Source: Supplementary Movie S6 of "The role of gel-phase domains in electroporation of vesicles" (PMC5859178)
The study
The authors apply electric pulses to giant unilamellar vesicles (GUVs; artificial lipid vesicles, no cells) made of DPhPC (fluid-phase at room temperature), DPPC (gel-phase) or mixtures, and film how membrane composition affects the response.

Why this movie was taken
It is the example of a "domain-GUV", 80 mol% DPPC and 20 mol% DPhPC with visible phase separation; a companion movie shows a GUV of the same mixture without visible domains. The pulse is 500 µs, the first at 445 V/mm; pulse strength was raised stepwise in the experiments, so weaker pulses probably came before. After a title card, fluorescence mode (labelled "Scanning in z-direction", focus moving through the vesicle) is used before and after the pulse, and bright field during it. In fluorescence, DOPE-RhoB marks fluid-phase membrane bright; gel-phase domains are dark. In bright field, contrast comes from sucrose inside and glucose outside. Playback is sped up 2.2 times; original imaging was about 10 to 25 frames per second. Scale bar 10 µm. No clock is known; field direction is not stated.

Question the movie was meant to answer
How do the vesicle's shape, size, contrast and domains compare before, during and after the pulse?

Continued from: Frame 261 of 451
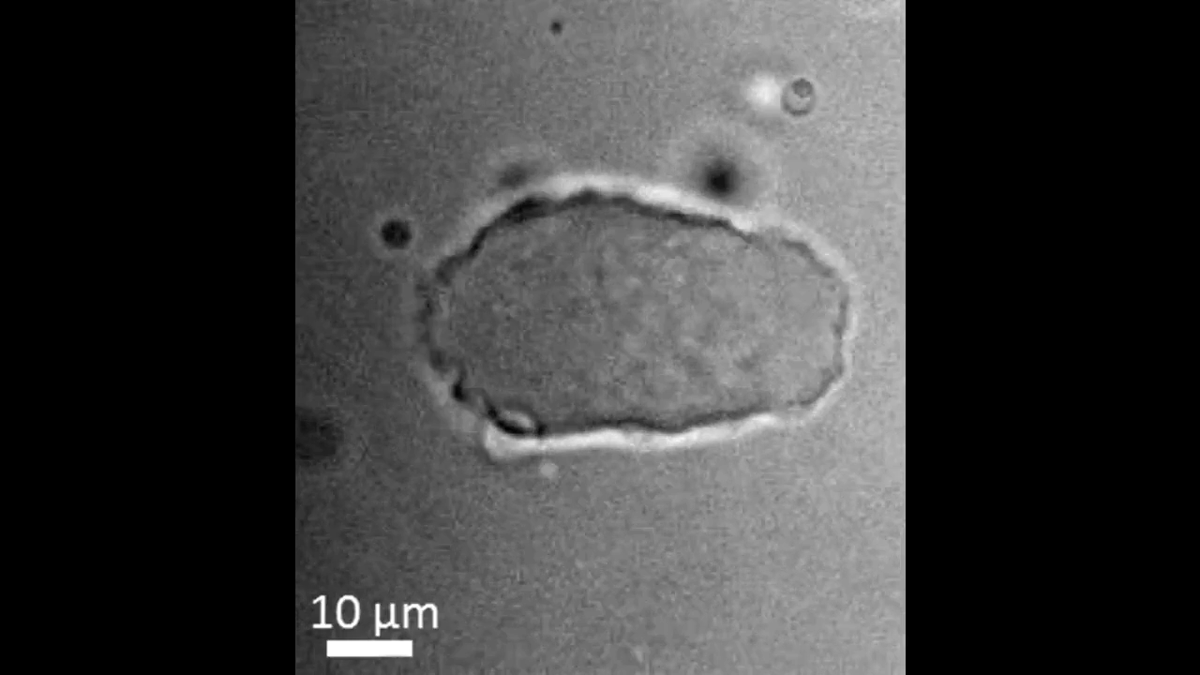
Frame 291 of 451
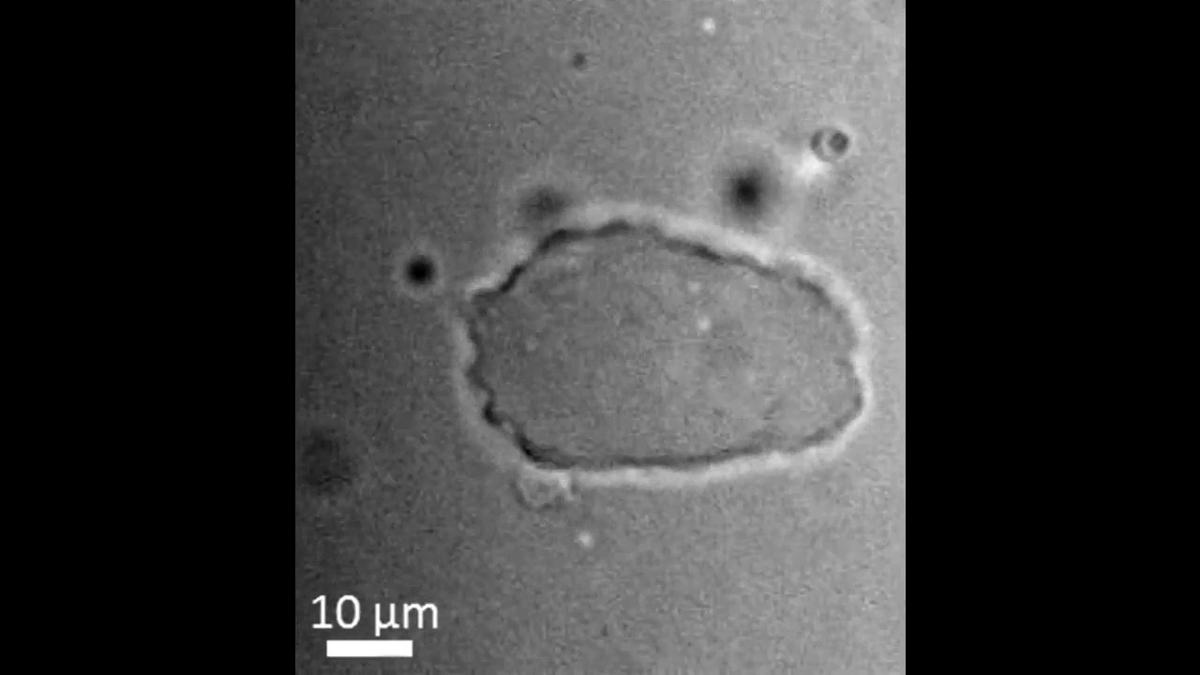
The vesicle is losing its sugar contrast while its shape settles. Over this interval the interior's darkness against the bath falls steadily by half to two thirds, although the estimated volume changes by only a few percent. Sucrose and glucose are therefore probably exchanging through openings that outlast the pulse, rather than more solution being squeezed out. At 10 to 25 pictures per second the interval lasts about one to a few seconds, so a rough diffusion estimate calls for a combined opening several micrometres wide, as one pore or many small ones. None is resolved, and a change in the vesicle's depth or focus could account for part of the fading.

The vesicle shortens from about 50 to 46 µm, mostly early, and then holds while its width stays near 28 µm. In other work fluid vesicles round up again after such pulses, so this arrest probably reflects the gel's resistance to shear and bending, with too little enclosed volume to push the creases out. The mottling fades and the flanks smooth, but one pole stays notched and angular. A smooth body of this outline has about a fifth less area than the original sphere; the rest is folded, lost or hidden by a deeper cross-section.

The halo evens out at the poles, as large pores closing or tilted membrane turning upright would both do. The lens-like body slips outside the rim at about the pace of a drifting particle, so its departure need not be lipid expulsion.

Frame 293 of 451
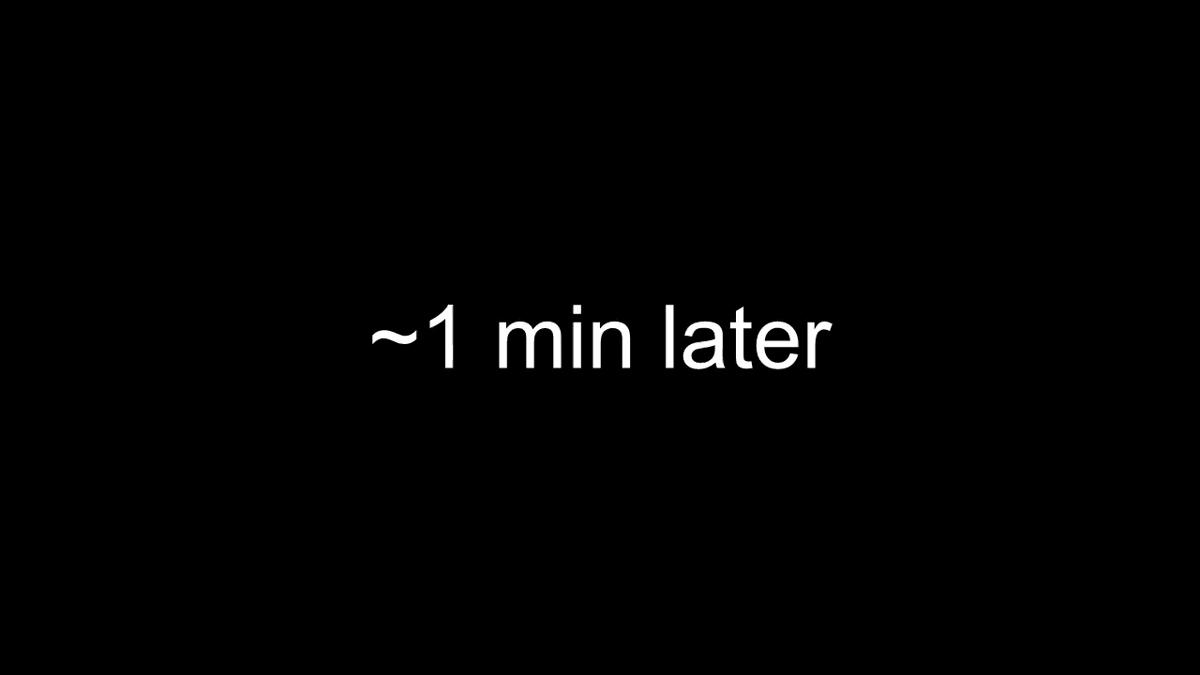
The vesicle was still dented and elongated, with its inside only slightly darker than the bath, when this stretch of bright field ended. Nothing moved in its last moment on screen. The movie then skips about a minute, so whatever the membrane did in that time goes unseen, and any difference afterwards cannot be assigned a speed or an order.

A minute is long for these processes. By a rough diffusion estimate, a single open pore of 1 µm radius would let a vesicle this size lose most of its sucrose–glucose difference in about 10 seconds. If contrast were still there later, large openings must have closed. In the fluid phase, lipids and DOPE-RhoB could probably spread over tens of micrometres if that phase is connected, while gel lipids would hardly move. Creases that last through the gap would therefore support gel holding the shape, while a rounded vesicle would mean the arrest was only slow relaxation.

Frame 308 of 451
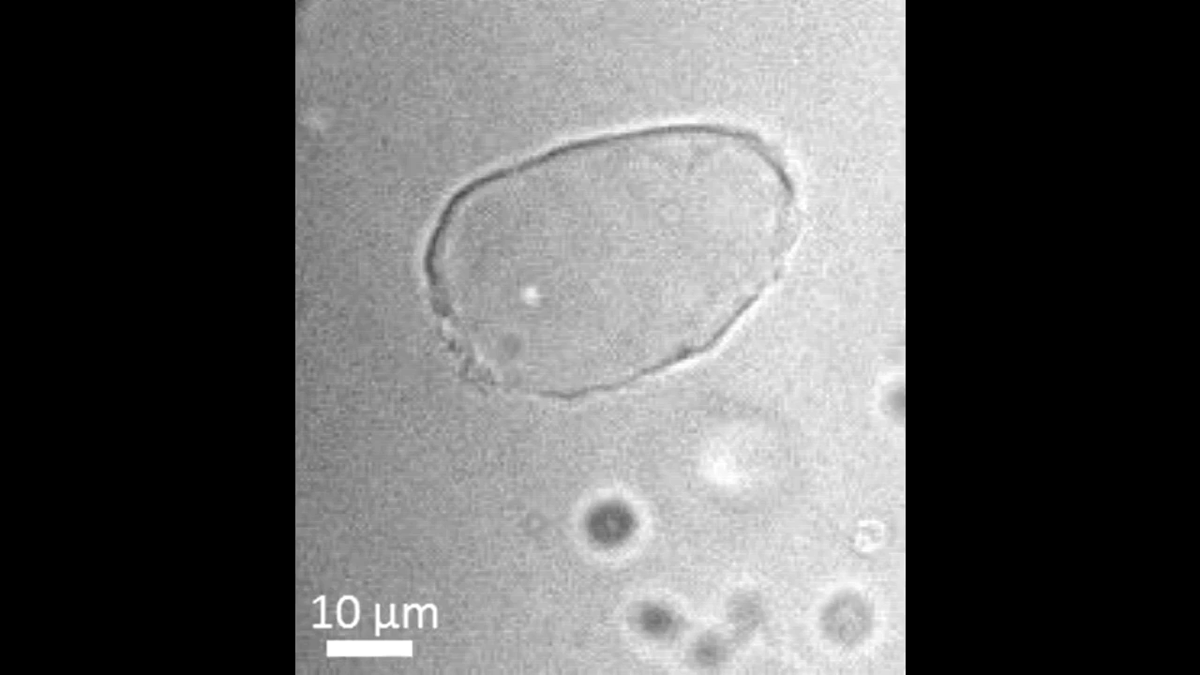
The vesicle has kept its distorted shape through the missing minute. It is about 44 by 28 µm, against 46 by 28 µm before the gap, with an angular corner on one flank. Slow rounding would probably have gone further, so this supports gel plates holding the membrane's shape around a reduced volume.

The interior now nearly matches the bath in brightness, so the loss of sugar contrast already under way before the gap has run almost to completion. Nearby bodies, probably small vesicles, still show dark centres and bright halos, which argues against a general loss of image contrast, although they lie at other depths. A halo along one flank suggests some difference remains, but the membrane edge itself may contribute.

One pole is ragged and granular, and the rim is faint and broken near the other. These could be unresealed cracks feeding the leak, or just crumpled or tilted membrane. The long axis has turned by about 20°; if the vesicle made no larger turn, the ragged pole is the one that faced the positive electrode and was notched before the gap.

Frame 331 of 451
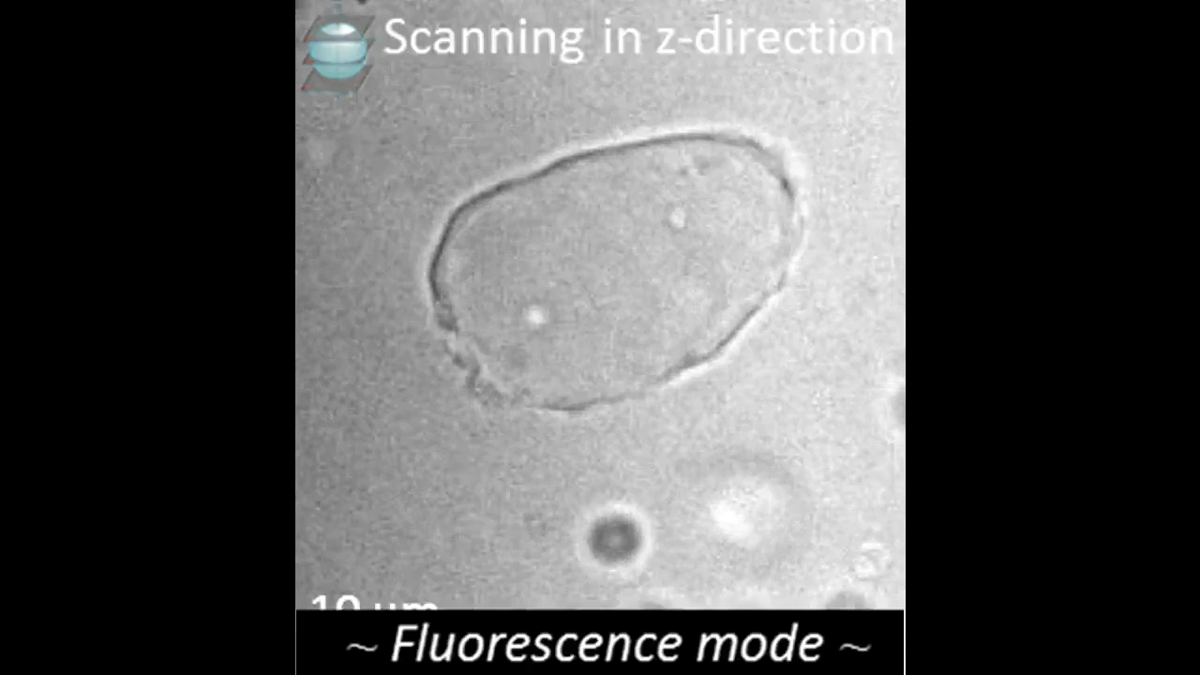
The vesicle holds its collapsed, elongated shape to the end of this bright-field stretch, still about 44 by 28 µm with one ragged pole. It neither rounds up nor crumples further, and its interior stays close to the bath in brightness. That fits a system near mechanical rest: with little sugar difference left there is little osmotic drive to reinflate it, and gel plates probably resist the weak forces that would smooth the creases.

The faint, broken rim at the other pole now shows a more continuous bright edge, while a ring-like body near it becomes more distinct. A small focus shift probably explains both, so tilted membrane is likelier there than the open crack I raised. The ragged pole keeps its granular outline and remains unexplained.

The vesicle drifts about 1 µm, and a bright spot over it moves farther, so that spot is not fixed to the membrane. DOPE-RhoB fluorescence comes next and may show whether domains line the damaged pole.

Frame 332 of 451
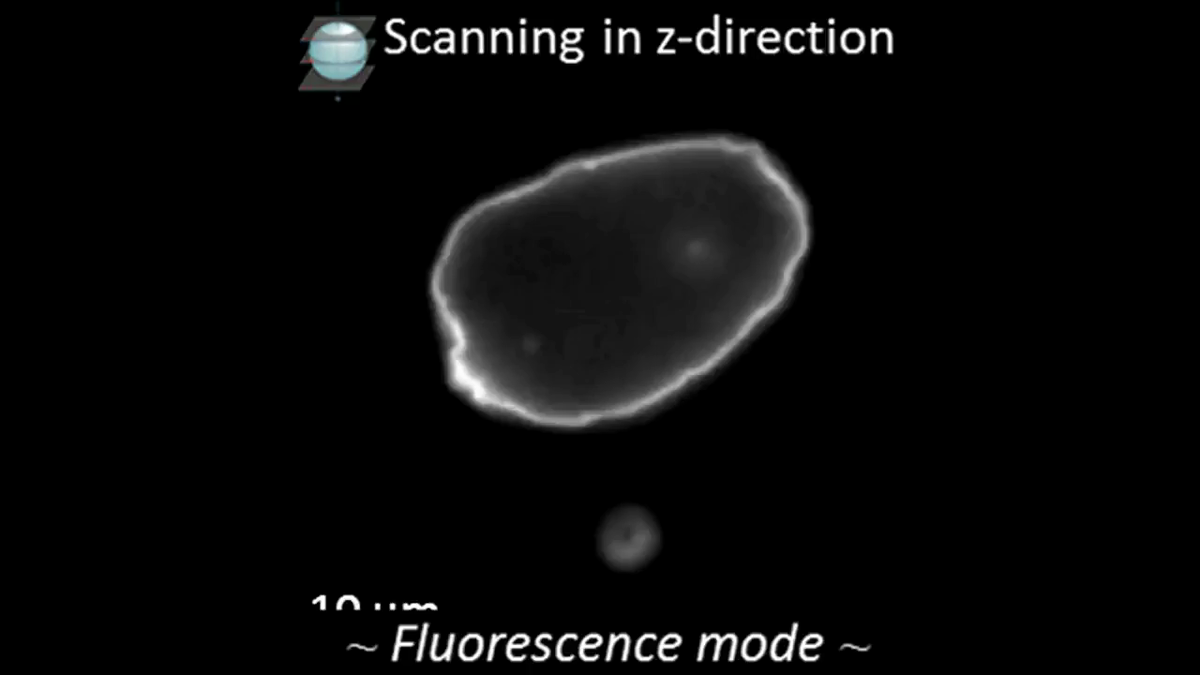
The vesicle is still closed around this level after the pulse. DOPE-RhoB traces an unbroken rim around the same elongated, angular shape seen in bright field, so the mode switch coincided with no clear shape change. The dye now runs unbroken around the pole with the faint bright-field edge, which further favours tilted membrane there over a crack. A large opening is not visible at this level, though blur could hide a small one and the caps are not yet in view.

At the ragged pole the dye signal is thicker and much brighter than elsewhere. Fluid-phase membrane is probably folded or piled up there, which could account for some of the missing surface area. A dye-rich clump that was already attached could look similar.

The corners and waviness persist where dye is continuous, so fluid lipid lines even the angular rim. Gel plates may still hold this shape, but as before the pulse, narrow domains cannot be seen edge-on.

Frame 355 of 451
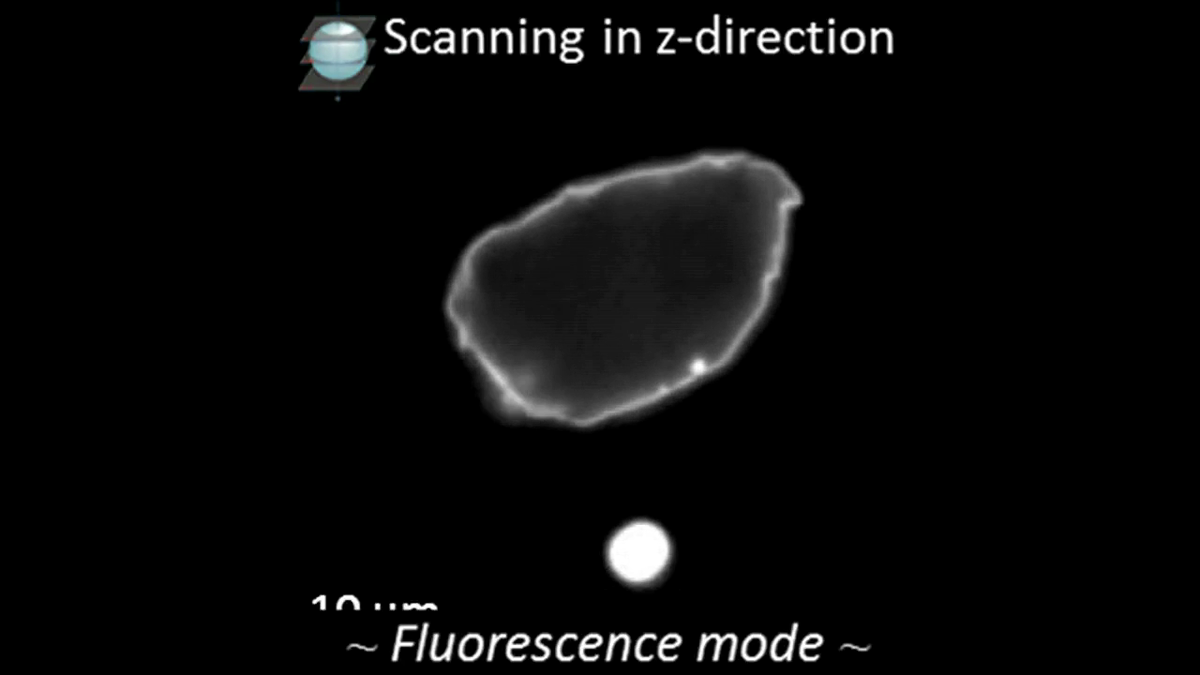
The vesicle remains a closed but crumpled shell, and the focus is now moving through it. It first holds still, then steps through successive levels while the neighbouring lipid body sharpens. The roughly 7% shorter outline is therefore a different section, not further shrinkage. Before the pulse, such sections stayed round; now they are angular, so the deformation extends through the vesicle's depth.

Nearly straight stretches of membrane meet at corners, and one pole comes to a sharp beak. A fluid bilayer would normally round off such bends, so gel plates probably hold them, with fluid lipid acting as hinges. DOPE-RhoB nevertheless lines the straight stretches too, so this arrangement is inferred, not seen.

At the ragged pole, the thick dye signal resolves into small lumps and loops, then blurs outside a thinner, unbroken rim. This favours locally folded membrane over one compact clump, though a cluster of small vesicles remains possible. No gap appears at these levels, and gel-bearing caps are still to come.

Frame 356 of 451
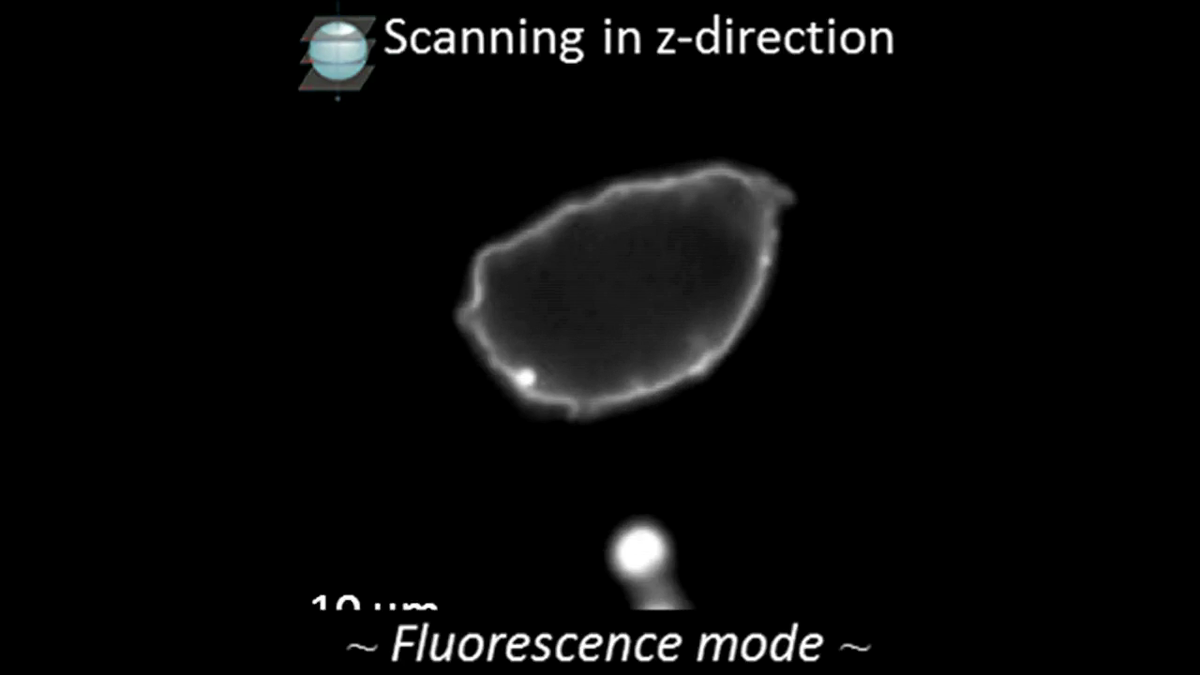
The vesicle's collapsed shell is now seen at another depth, where its spare membrane gathers into creases and short outward folds. So much outline changes in one frame, just as the neighbouring lipid body's appearance changes too, that a focus step explains it better than fresh crumpling or further shrinkage. The beak becomes a short flap outside the rim, a small knob protrudes from a corner at the other pole, and a hooked spur leaves one flank. Such folds could hold some of the area left spare by lost volume, with gel probably resisting their smoothing.

The rim dims beside the spur. A tilted fold, a gel patch without DOPE-RhoB or a small defect could each do this.

One bright rim spot blurs out while another sharpens where the ragged pole had only a haze, so these are two bodies at different depths. That pole therefore includes a compact, dye-rich body, which weakens my preference for folds alone there.

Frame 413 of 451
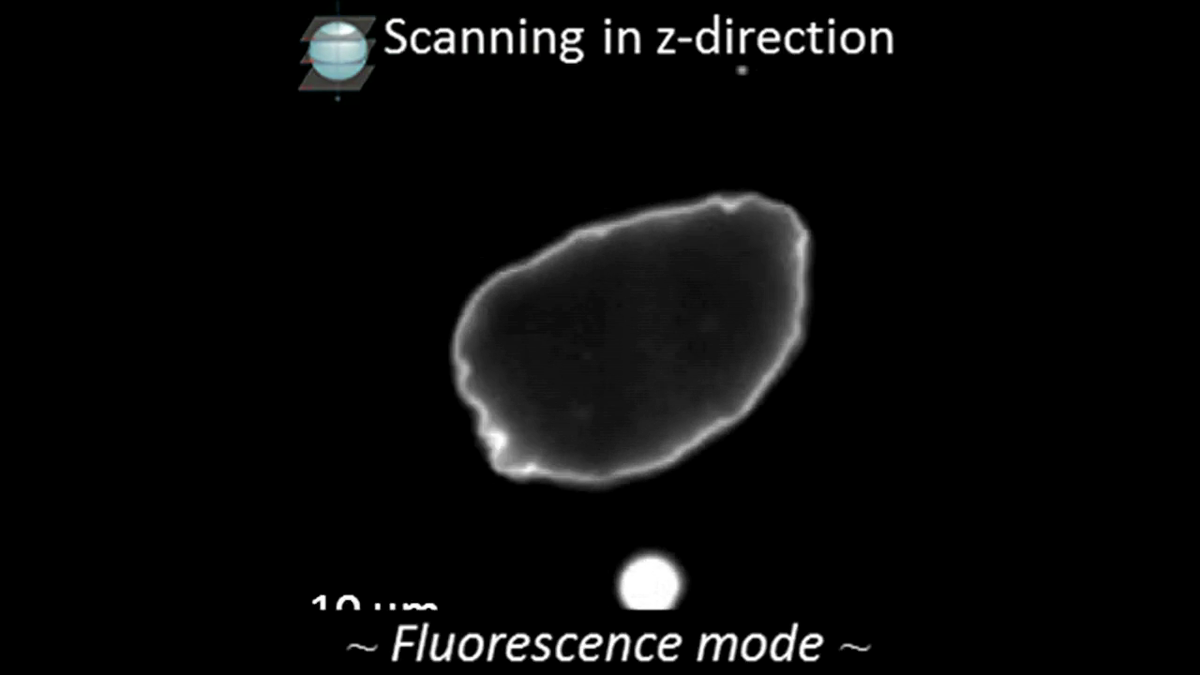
The vesicle does not change shape over this interval; its crumpled shell is static while the focus runs past one cap and returns. The same rim spot and inward kinks reappear on the way back, so these folds last at least as long as the scan, as expected if gel resists unfolding. The shrinking, blurring and regrowth of the outline are therefore changes of level, not collapse and reinflation.

Near the cap, a nearly straight dark line runs from a dent in one flank across the dye-bearing surface. A shorter dark streak lies beside it at a slightly different level, and an angular dye-poor patch sits near the beaked pole. The line and the patch return on the way back. They could be gel excluding DOPE-RhoB, which would mean that some domains survive, the line perhaps marking where the shell buckled; a sharp crease or narrow tear could look similar. The pattern looks sparser than the streaks before the pulse, though the tilted, wrinkled cap hides much.

Near the widest level the outline is again about 44 by 28 µm, with an unbroken rim and smoother flanks. Bright kinks and lumps cluster at the ragged pole, which favours folded membrane there, alongside the compact body at another depth.

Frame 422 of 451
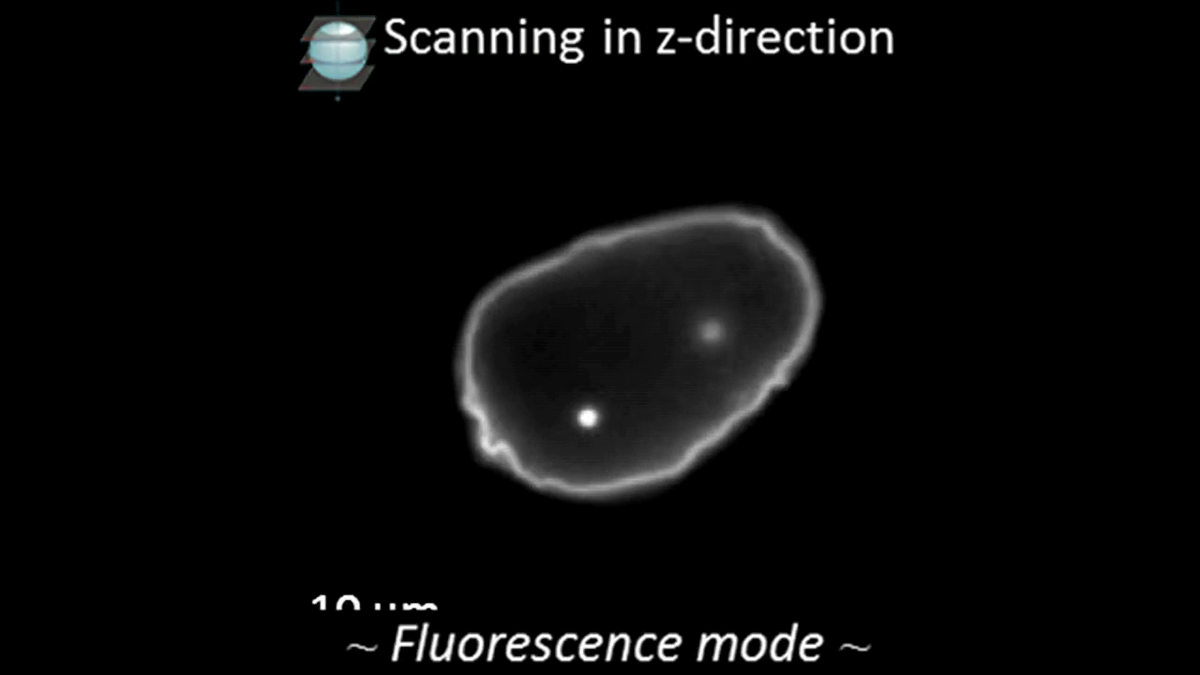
The vesicle keeps its collapsed shape while the focus moves away from the cap just scanned, so nothing here looks like new deformation. The outline stays nearly as wide while the very bright neighbouring body fades from focus, and two dye-rich spots come up within it. Both were already faint hazes at the same places, so the focus is revealing them; they are not forming now.

One spot is compact and sharp while the rim around it is still wide, placing it probably inside the vesicle rather than on the outer surface. The other is still blurred and lies deeper along the scan. They could be enclosed small vesicles or lipid clumps, or inward folds of a sunken cap, which would hold some of the spare area. The movie cannot show whether the pulse made them.

At the ragged pole the bright lumps give way to one thin, zigzag line, further supporting pleated membrane there. DOPE-RhoB still lines an unbroken rim, so no large crack is open at these levels.

